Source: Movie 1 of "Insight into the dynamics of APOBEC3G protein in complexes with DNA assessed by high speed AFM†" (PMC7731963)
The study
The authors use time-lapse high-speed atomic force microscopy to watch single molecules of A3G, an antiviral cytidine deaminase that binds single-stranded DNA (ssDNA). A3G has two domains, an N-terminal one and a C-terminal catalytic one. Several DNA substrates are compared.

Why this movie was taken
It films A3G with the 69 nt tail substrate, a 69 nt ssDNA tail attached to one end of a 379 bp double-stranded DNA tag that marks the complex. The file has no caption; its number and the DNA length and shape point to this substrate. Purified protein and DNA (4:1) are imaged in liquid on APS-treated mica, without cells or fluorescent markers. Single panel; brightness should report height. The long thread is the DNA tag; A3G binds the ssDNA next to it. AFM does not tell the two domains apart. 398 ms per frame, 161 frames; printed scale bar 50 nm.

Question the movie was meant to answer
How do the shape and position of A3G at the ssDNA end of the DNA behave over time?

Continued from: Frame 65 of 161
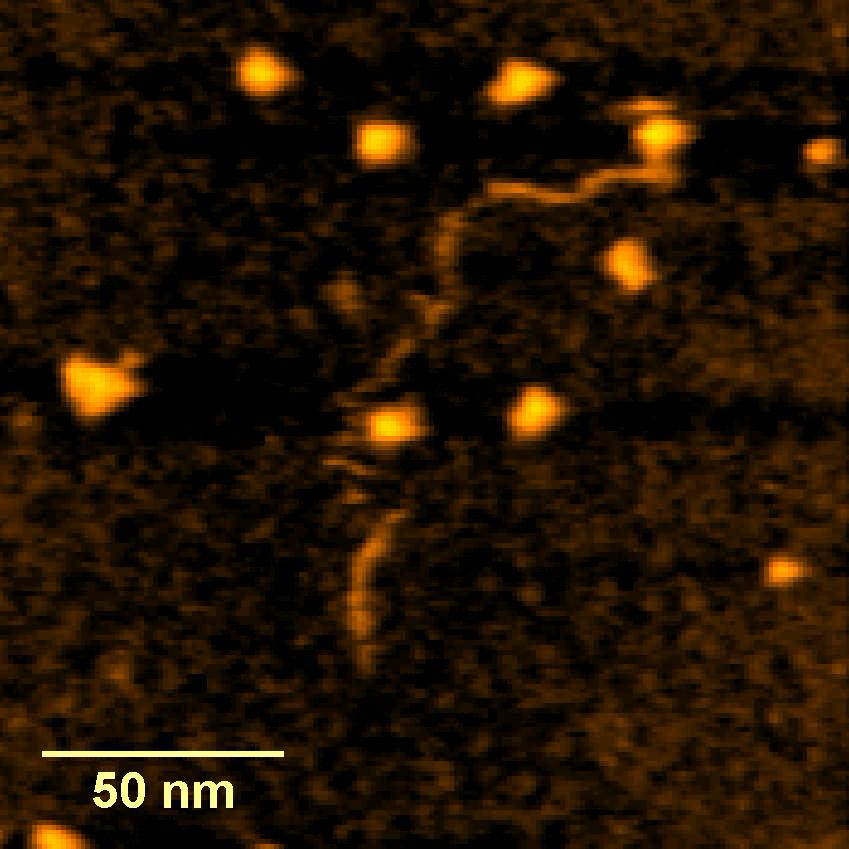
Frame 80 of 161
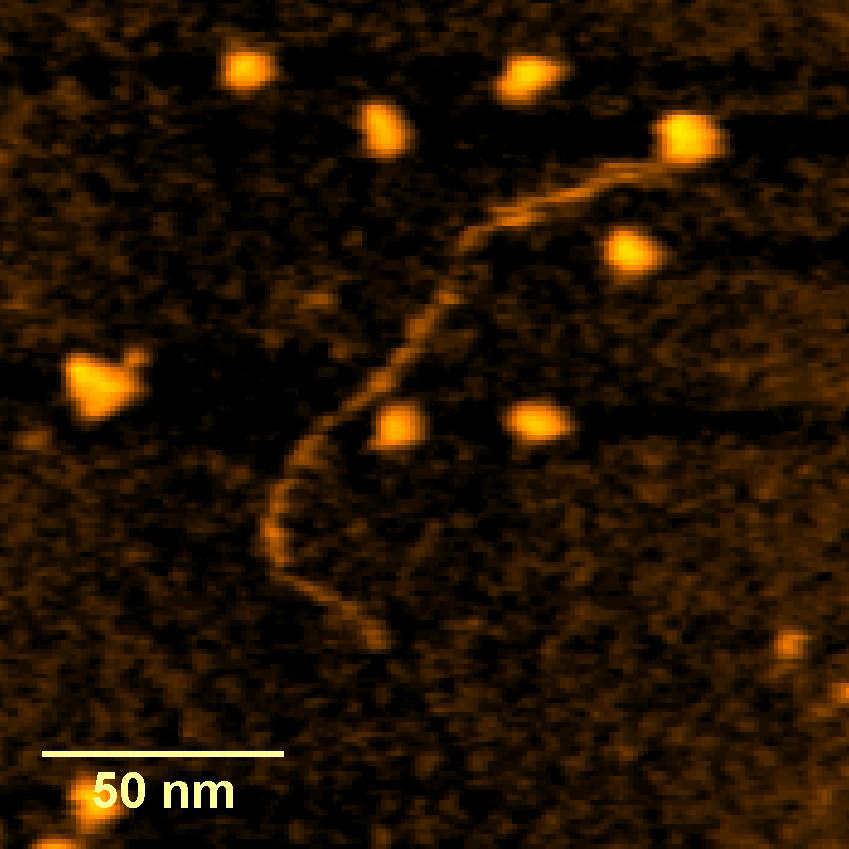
A3G spends most of these 6 seconds stretched out on the tailed end, then compacts without letting go. In frames 67, 73, 75 and 77 it has a main body and a second lobe about 6–8 nm farther from the duplex, and in frame 70 it reaches about 20 nm with an irregular, possibly three-part outline. Free A3G nearby stays largely single, so this is not a shared scan effect.

By frame 80 the protein is one rounded body seated directly on the duplex tip, with the neck no longer visible. Its area, about 90 nm², is as large as most of the stretched forms, so the lobe was drawn in rather than lost. That fits two domains of one molecule separating on their flexible link and closing again. But the closed body is still about one and a half times the size of its free neighbours, so a pair of A3G molecules parting and rejoining fits as well; the DNA beneath adds some of the bulk. The third bulge could be folded ssDNA. Over the same interval A3G has moved outward by roughly 10 nm relative to the distant free particles.

The duplex is continuous by frame 67, ruling out cleavage. Its middle stays on the outer side of the free A3G, brushes it, then bows away as the bare end hooks back.

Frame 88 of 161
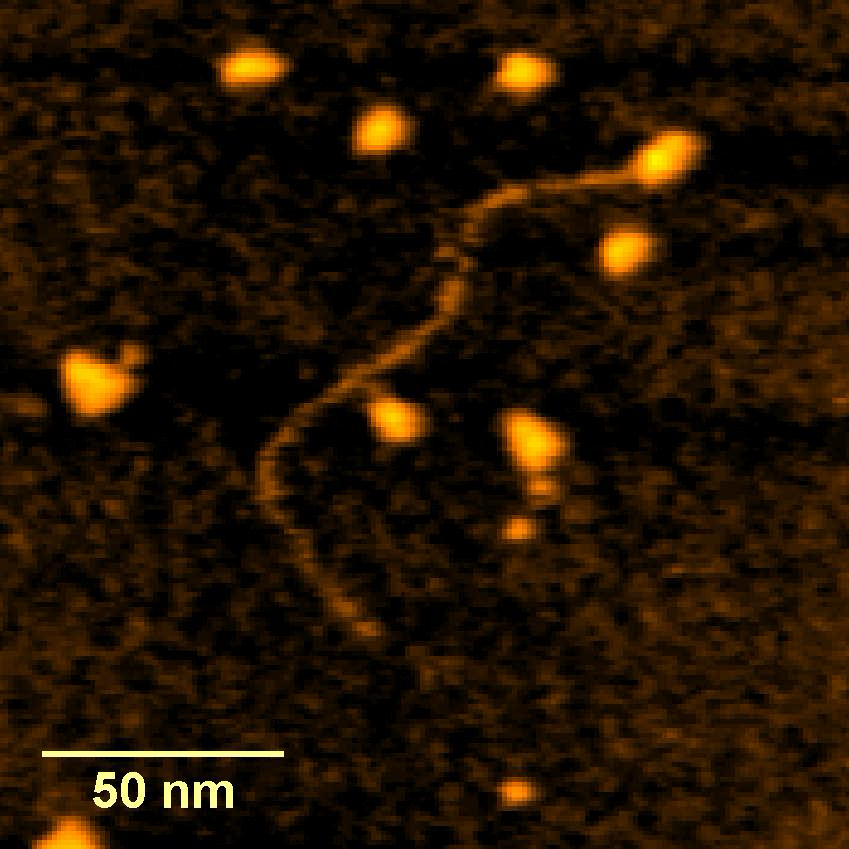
A3G stays on the tailed end for another 3.2 seconds, opens briefly and then lines up with the duplex. It begins as a compact body on the tip and becomes a wedge. In frame 85 a small lobe sits about 7 nm from the main body, and by frames 87 and 88 the protein is one tilted oval continuing the DNA. The adjacent free A3G stays single throughout. The lobe's quick return and withdrawal, with no lasting change in the size of the complex, favour parts that stay joined, such as domains on their flexible link. A second A3G held on the same tail, or exposed ssDNA, remains possible.

The adjoining duplex buckles into an S in frame 87 and straightens one scan later, as A3G ends about 5 nm from its earlier seat; the ssDNA probably lets both pivot. The bare end curls back, then uncurls, consistent with thermal motion over weak mica contacts.

One free A3G appears to gain a partner. A streak passes nearby in frame 87, and in frame 88 that particle is suddenly larger by about a third, with two tiny particles trailing from it. A mobile molecule, or part of one, has probably just attached to it.

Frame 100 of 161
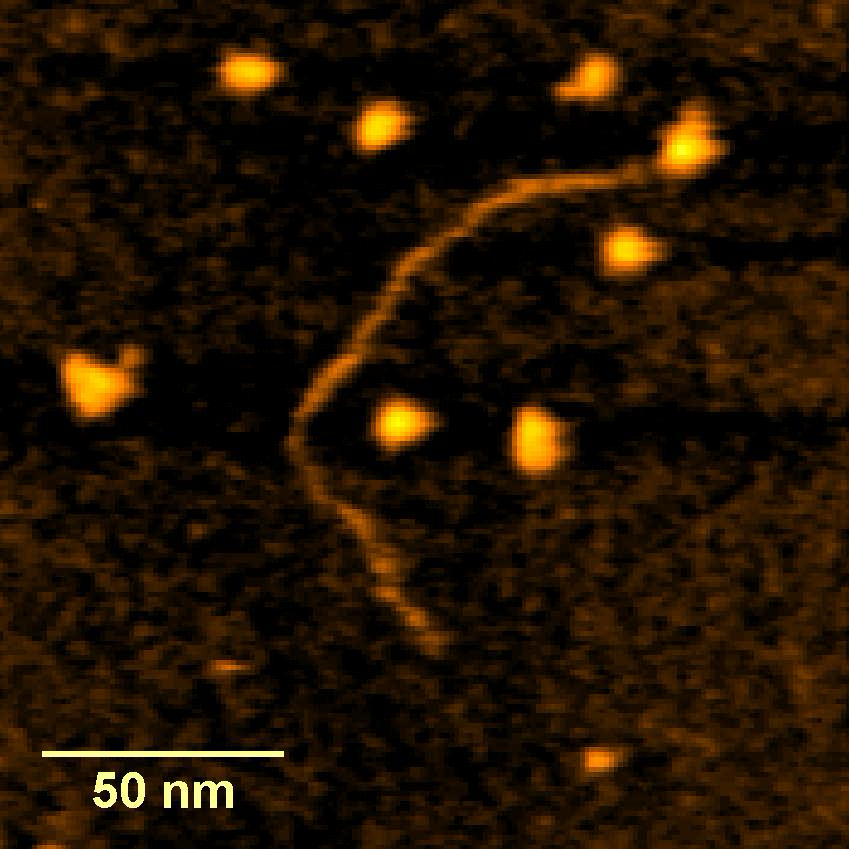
A3G stays on the tailed end for another 4.8 seconds, repeatedly opening and closing there. It broadens into a wedge, shows a small lobe about 6 nm from the main body in frame 92, and stands as one elongated body in frame 94. It is notched in frame 96, oval in frame 98 and shouldered again in frame 100. The lobe's recurrence strengthens the case for a mobile part, most simply a domain, though folded ssDNA or a second A3G could also form it. A3G ends about 5 nm farther out, joined by a faint stretch that is probably thinly tracked duplex or exposed ssDNA.

A free A3G, by contrast, hops about 14 nm toward the complex between frames 97 and 98, stopping roughly 24 nm from the bound protein with a small projection. The mica therefore holds it weakly, and no binding follows.

The duplex closes its gap, relaxes from an S into a smooth arc and clears the free A3G it had brushed. The two small trailing particles are gone by frame 90, but the free A3G they trailed stays enlarged and elongated, about 80 nm² against 55 before. At least one small protein has therefore probably joined it, making it a likely pair.

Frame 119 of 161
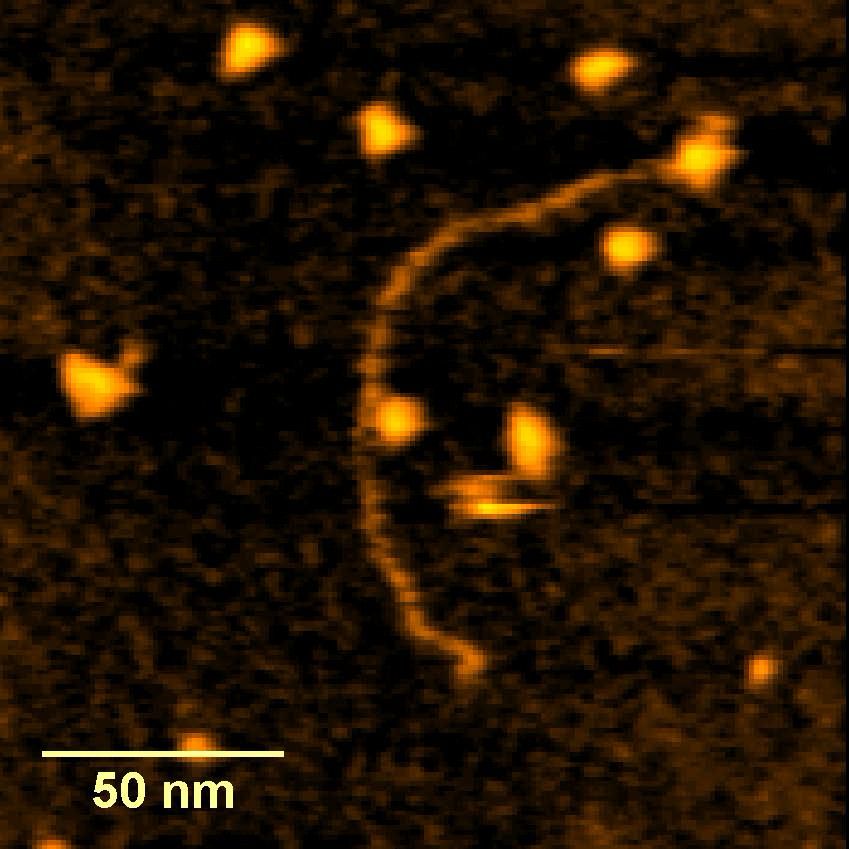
A3G keeps its hold on the tailed end for another 7.6 seconds while cycling between open and closed forms. It carries a second lobe on the side away from the duplex in many scans from frame 103 to frame 111, closes to a compact oval in frames 113 and 116, then in frame 119 shows a small lobe again, about 8 nm from the main body. The nearest free A3G stays single, so the cycle is not a shared scan effect. Domains separating on their flexible link fit well. However, the complex still covers about 84 nm² on average, against about 60 nm² for that single neighbour, so a second A3G or folded ssDNA could be the moving part. The faint stretch beside A3G fills in by frame 106, so it was probably thinly tracked duplex.

The duplex middle swings about 15 nm back against a free A3G by frame 113 and is still touching in frame 119. This is a longer contact than before, but chance adhesion could explain it.

A streaked particle now lies beside the elongated free A3G, which stays intact. It is probably a mobile protein newly landed from solution rather than a piece split off.

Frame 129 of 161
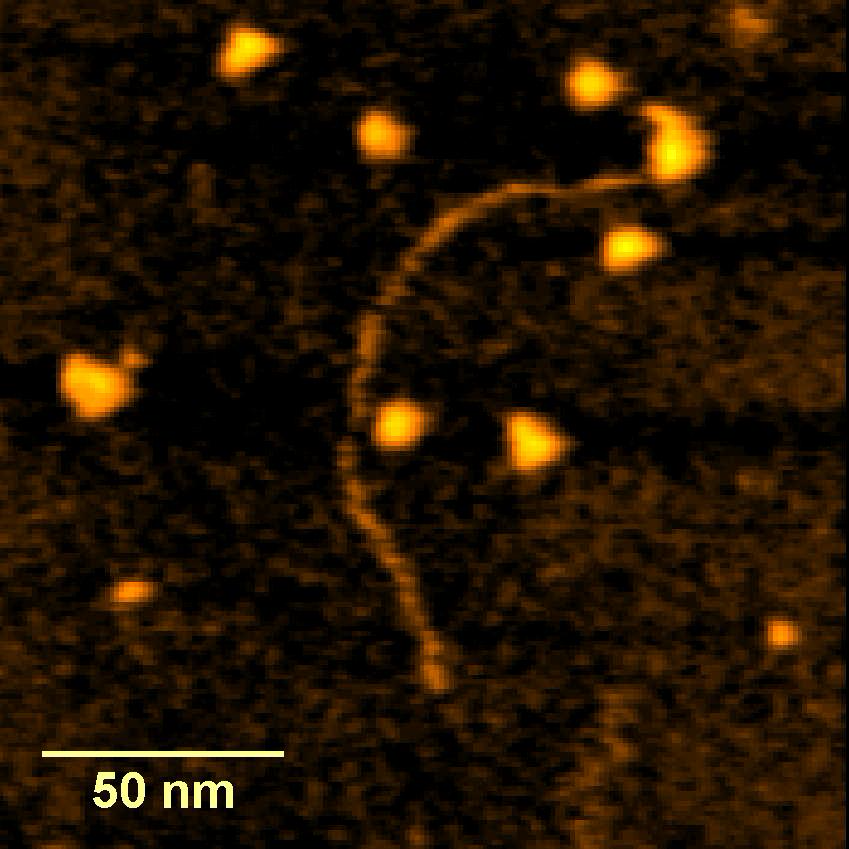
A3G stays on the tailed end for another 4 seconds and spends most of it open. It is compact in frame 122, then in frame 123 a small rounded body stands clear of the main one, with their centres about 10 nm apart and a visible gap. One scan later the two are joined again. The main body alone is then about the size of one free A3G, and the small body covers less than half that area. The lobe persists through frame 127, and in frame 129 becomes a hooked arm reaching about 9 nm toward a free A3G without touching it. Domains swinging on their flexible link could do this, but so wide a separation also suits a second A3G, only partly recorded, that shares the tail; exposed ssDNA could form the arm. The nearest free A3G stays single.

The newly landed particle jumps about 28 nm to the other side of the elongated free A3G, almost touches it in frame 122, breaks into streaks and is gone by frame 129. This mobility supports a weakly held molecule, probably free protein. A3G is known to oligomerize, but no stable pair forms from this encounter.

The duplex leaves the free A3G it had touched since about frame 113, now clearing it by 2–3 nm. This reversible contact still contrasts with the lasting hold at the tail.

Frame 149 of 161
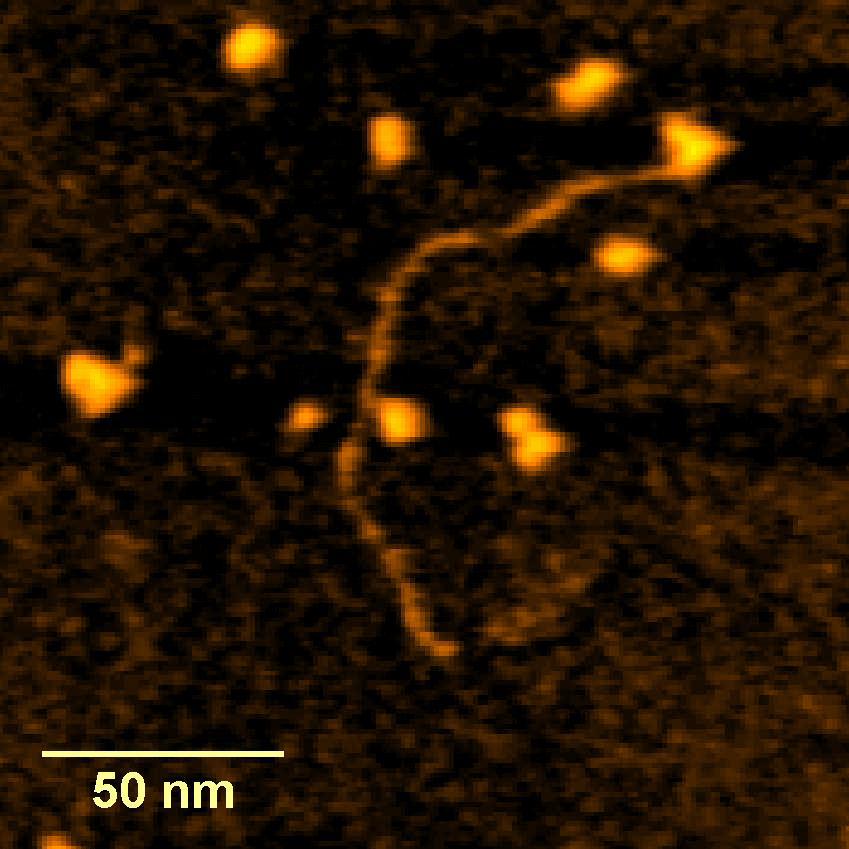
A3G remains on the tailed end for another 8 seconds, and its second lobe changes position before drawing in. The hooked arm of frame 129 becomes a lobe beside the duplex by frame 132, projects away from it in frames 136 and 138, and is packed against an irregular body in frame 139. In frame 143 it lies on the duplex side, about 10 nm from the main body. By frame 149 A3G is an angular wedge, only partly compact. Domains moving on their flexible link fit, combined with rotation on the ssDNA, but the complex still covers about 90 nm², so a second A3G or folded ssDNA is not excluded.

The free A3G that grew around frame 88 is notched in frame 142 and two-lobed in frames 146 and 149, with lobes about 5 nm apart. Because it had gained material, these may be two molecules rather than two domains. Another free A3G, near the complex, becomes longer by a third from about frame 143, just after a small particle appears between it and the complex in frame 142, so a passing molecule may have joined it.

A small mobile particle, perhaps loosely held protein, approaches the duplex, touches it in frame 142 and backs off, without stable binding. The duplex meanwhile rests against the neighbouring free A3G again from about frame 139, while its upper arm sags into an S, consistent with thermal bending.

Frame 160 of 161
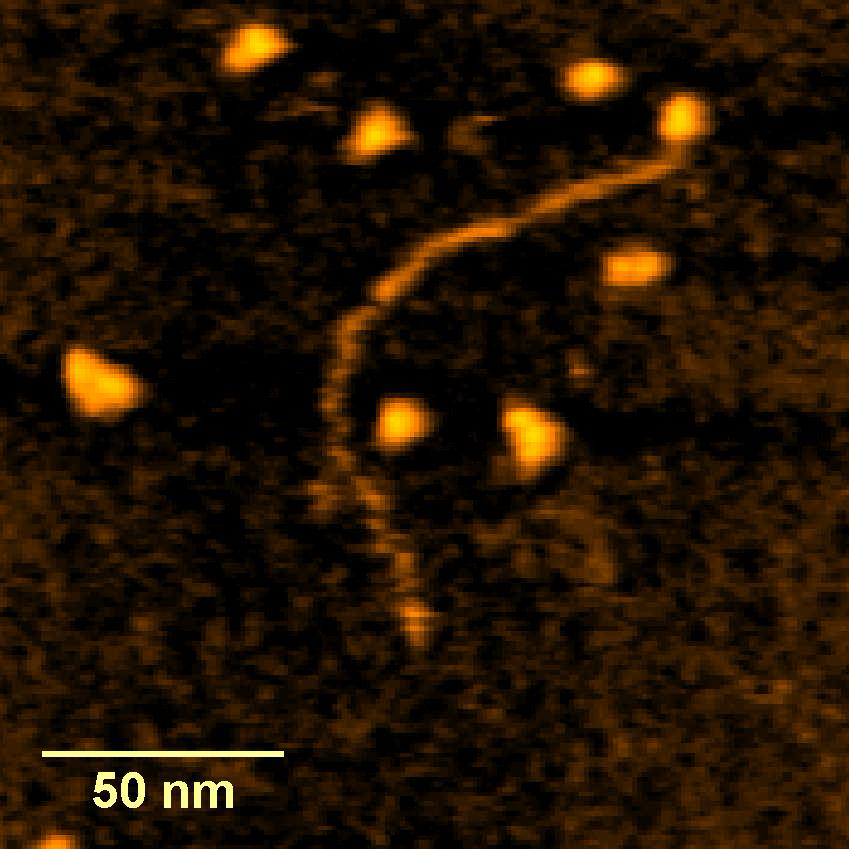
The A3G complex abruptly loses bulk on the tailed end without letting go. It goes from the angular wedge to a notched, two-lobed body in frame 151 and a broad, jagged one in frame 152. One scan later it is a small oval, its footprint down from about 100 to 58 nm² and its height now like that of single free A3G, and it stays so through frame 160. Earlier dips to this size lasted only a scan or two. A second A3G probably left, leaving one molecule on the tail. No departing molecule is caught, though faint mobile material lies by the duplex about 50 nm away in frames 154 and 155. Tight domain closure, or sliding off the duplex so that no DNA lies beneath, could contribute.

A3G also shifts about 5 nm to the side of the duplex tip. DNA extends past it in frame 153, and a thin, faint strand of about 8 nm leaves the junction in frames 157 and 158. It may be ssDNA uncovered by the lost protein, but it could be poorly tracked duplex.

The side lobe of the distant free A3G disappears around frame 155, when a streak crosses that spot, yet the particle's total area does not fall. The lobe therefore probably folded or was swept against the body. The small mobile particle touches the duplex again, then leaves its spot by frame 160. The duplex bows clear of the neighbouring free A3G, so that contact too was reversible.

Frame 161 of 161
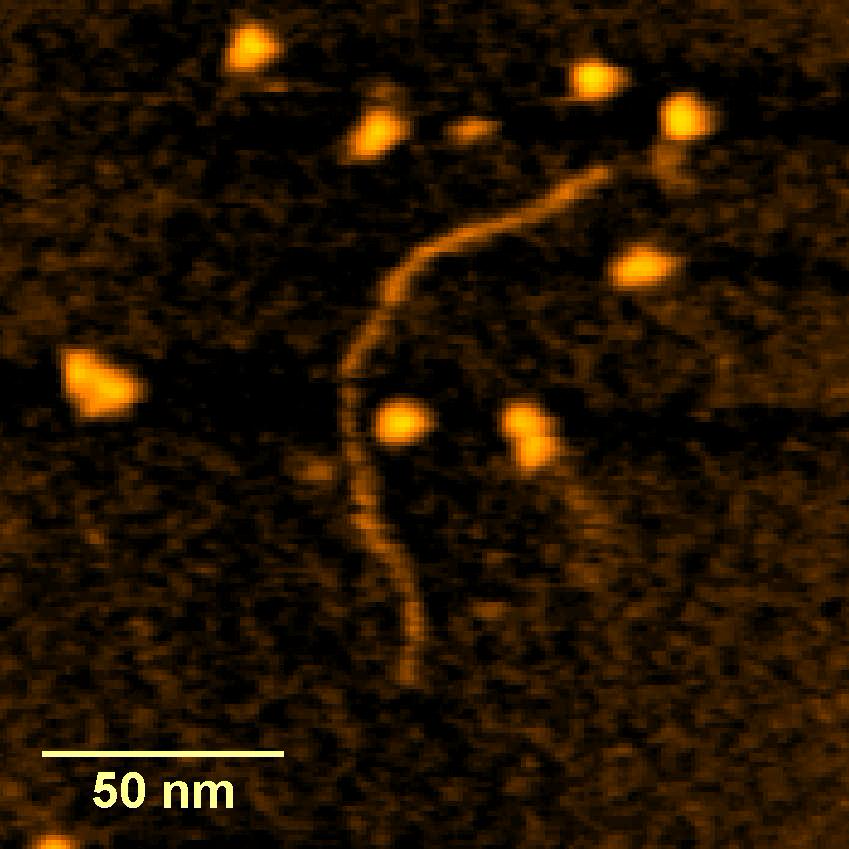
A3G stays compact and nearly in place while the duplex seems to slip away from it, opening a gap of about 10 nm at the junction. The bare end reaches about 8 nm farther out, and the thread up to the gap measures about 135 nm, close to the full length of the 379 bp tag. The duplex therefore probably slid lengthwise rather than being cut.

A faint hooked strand of about 9 nm still leaves A3G. It could be ssDNA, and a stretched 69 nt tail is long enough to bridge the gap, or the duplex tip caught while moving. Earlier gaps closed again, but with no later frame, release of A3G cannot be excluded.

The enlarged free A3G is two-lobed again, with lobes about 5 nm apart, while the one nearest the duplex stays single. Having gained material around frame 88, it may be two touching molecules as easily as one with its domains open. Over 64 seconds, A3G has kept its place at the tailed end while its shape changed repeatedly, and it ends at about the size of one free molecule.

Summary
A3G binds ssDNA through a flexible two-domain structure, letting it hold a tail while changing shape and orientation. The complex is already formed at 0 s: tall A3G sits on one end of the roughly 140–150 nm duplex, and the other end stays bare. It covers nearly twice the area of single free A3G, so it may start as a dimer, as most such complexes did at this 4:1 ratio in other AFM work (PMC6298963). A3G remains at the tailed end until at least 63 s. Early on, it shifts, rotates and varies between elongated, wedge-like and nearly round forms (0–24 s), while the duplex swings around it as if hinged by the tail. From about 26 s it repeatedly shows a second lobe 6–10 nm from its main body: at 26–31 s, 33.5 s, 35–38 s, 41–44 s and in many scans from 47 to 60 s. It closes in between. At 60.5 s its footprint falls in one scan from about 100 to 58 nm², the size of one free A3G, and stays there; a second A3G probably left. The duplex bends thermally and touches free A3G only temporarily; its gaps close in later scans, ruling out cleavage. The last scan (63.7 s) opens a junction gap of about 10 nm whose outcome is unseen.

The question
The movie answers this partly. Position is the clearer part: A3G stays at the tailed end but pivots there and drifts about 15 nm overall relative to distant particles, without travelling along the duplex (frames 1, 23, 119). Frame 64 shows it offset on a narrow neck. Shape alternates between compact (frames 80, 113, 122) and two-lobed or elongated (frames 67–77, 103–111, 119, 123–129, 136–143). This resembles the compact and dumbbell forms described for A3G, with domains joined by a short flexible linker (PMC6298963). But the complex is larger than one free A3G until frame 152, so the moving lobe could be a domain, a second A3G or folded ssDNA, and rotation adds to the change. Movement along the tail is unresolved because the ssDNA is hidden, and frame 161 leaves release open. One complex gives no reliable rates.

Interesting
1. A free A3G of single-molecule size shows two lobes about 6 nm apart (frame 51). Domain opening may not require DNA. Confidence is low to moderate: it is brief, and motion during scanning or bound RNA could mimic it. The longer-lived two-lobed free particle (frames 146, 149, 161) is weaker evidence, because it grew around frame 88 and may be a pair. RNase-treated protein, monomeric mutants and linker variants, with particle volumes measured, would test this.

2. When the bound protein shrinks to single size (frame 153), a faint strand of 8–9 nm soon appears at the junction (frames 157, 158, 161). A departing A3G might uncover ssDNA. Confidence is moderate for the loss of bulk and low for the strand, which could be poorly tracked duplex; wild-type A3G showed no measurable dissociation from ssDNA at low force in optical tweezers (PMC6946564). Calibrated volumes, monomeric mutants and different tail lengths could test it.

3. The duplex repeatedly rests against a free A3G and leaves; frame 119 falls within a contact of about 5 s. This could be weak duplex affinity that helps A3G find ssDNA, or chance crowding on mica. Confidence is low. Contact times with fully double-stranded DNA, different salt concentrations and an inert control protein would distinguish these.

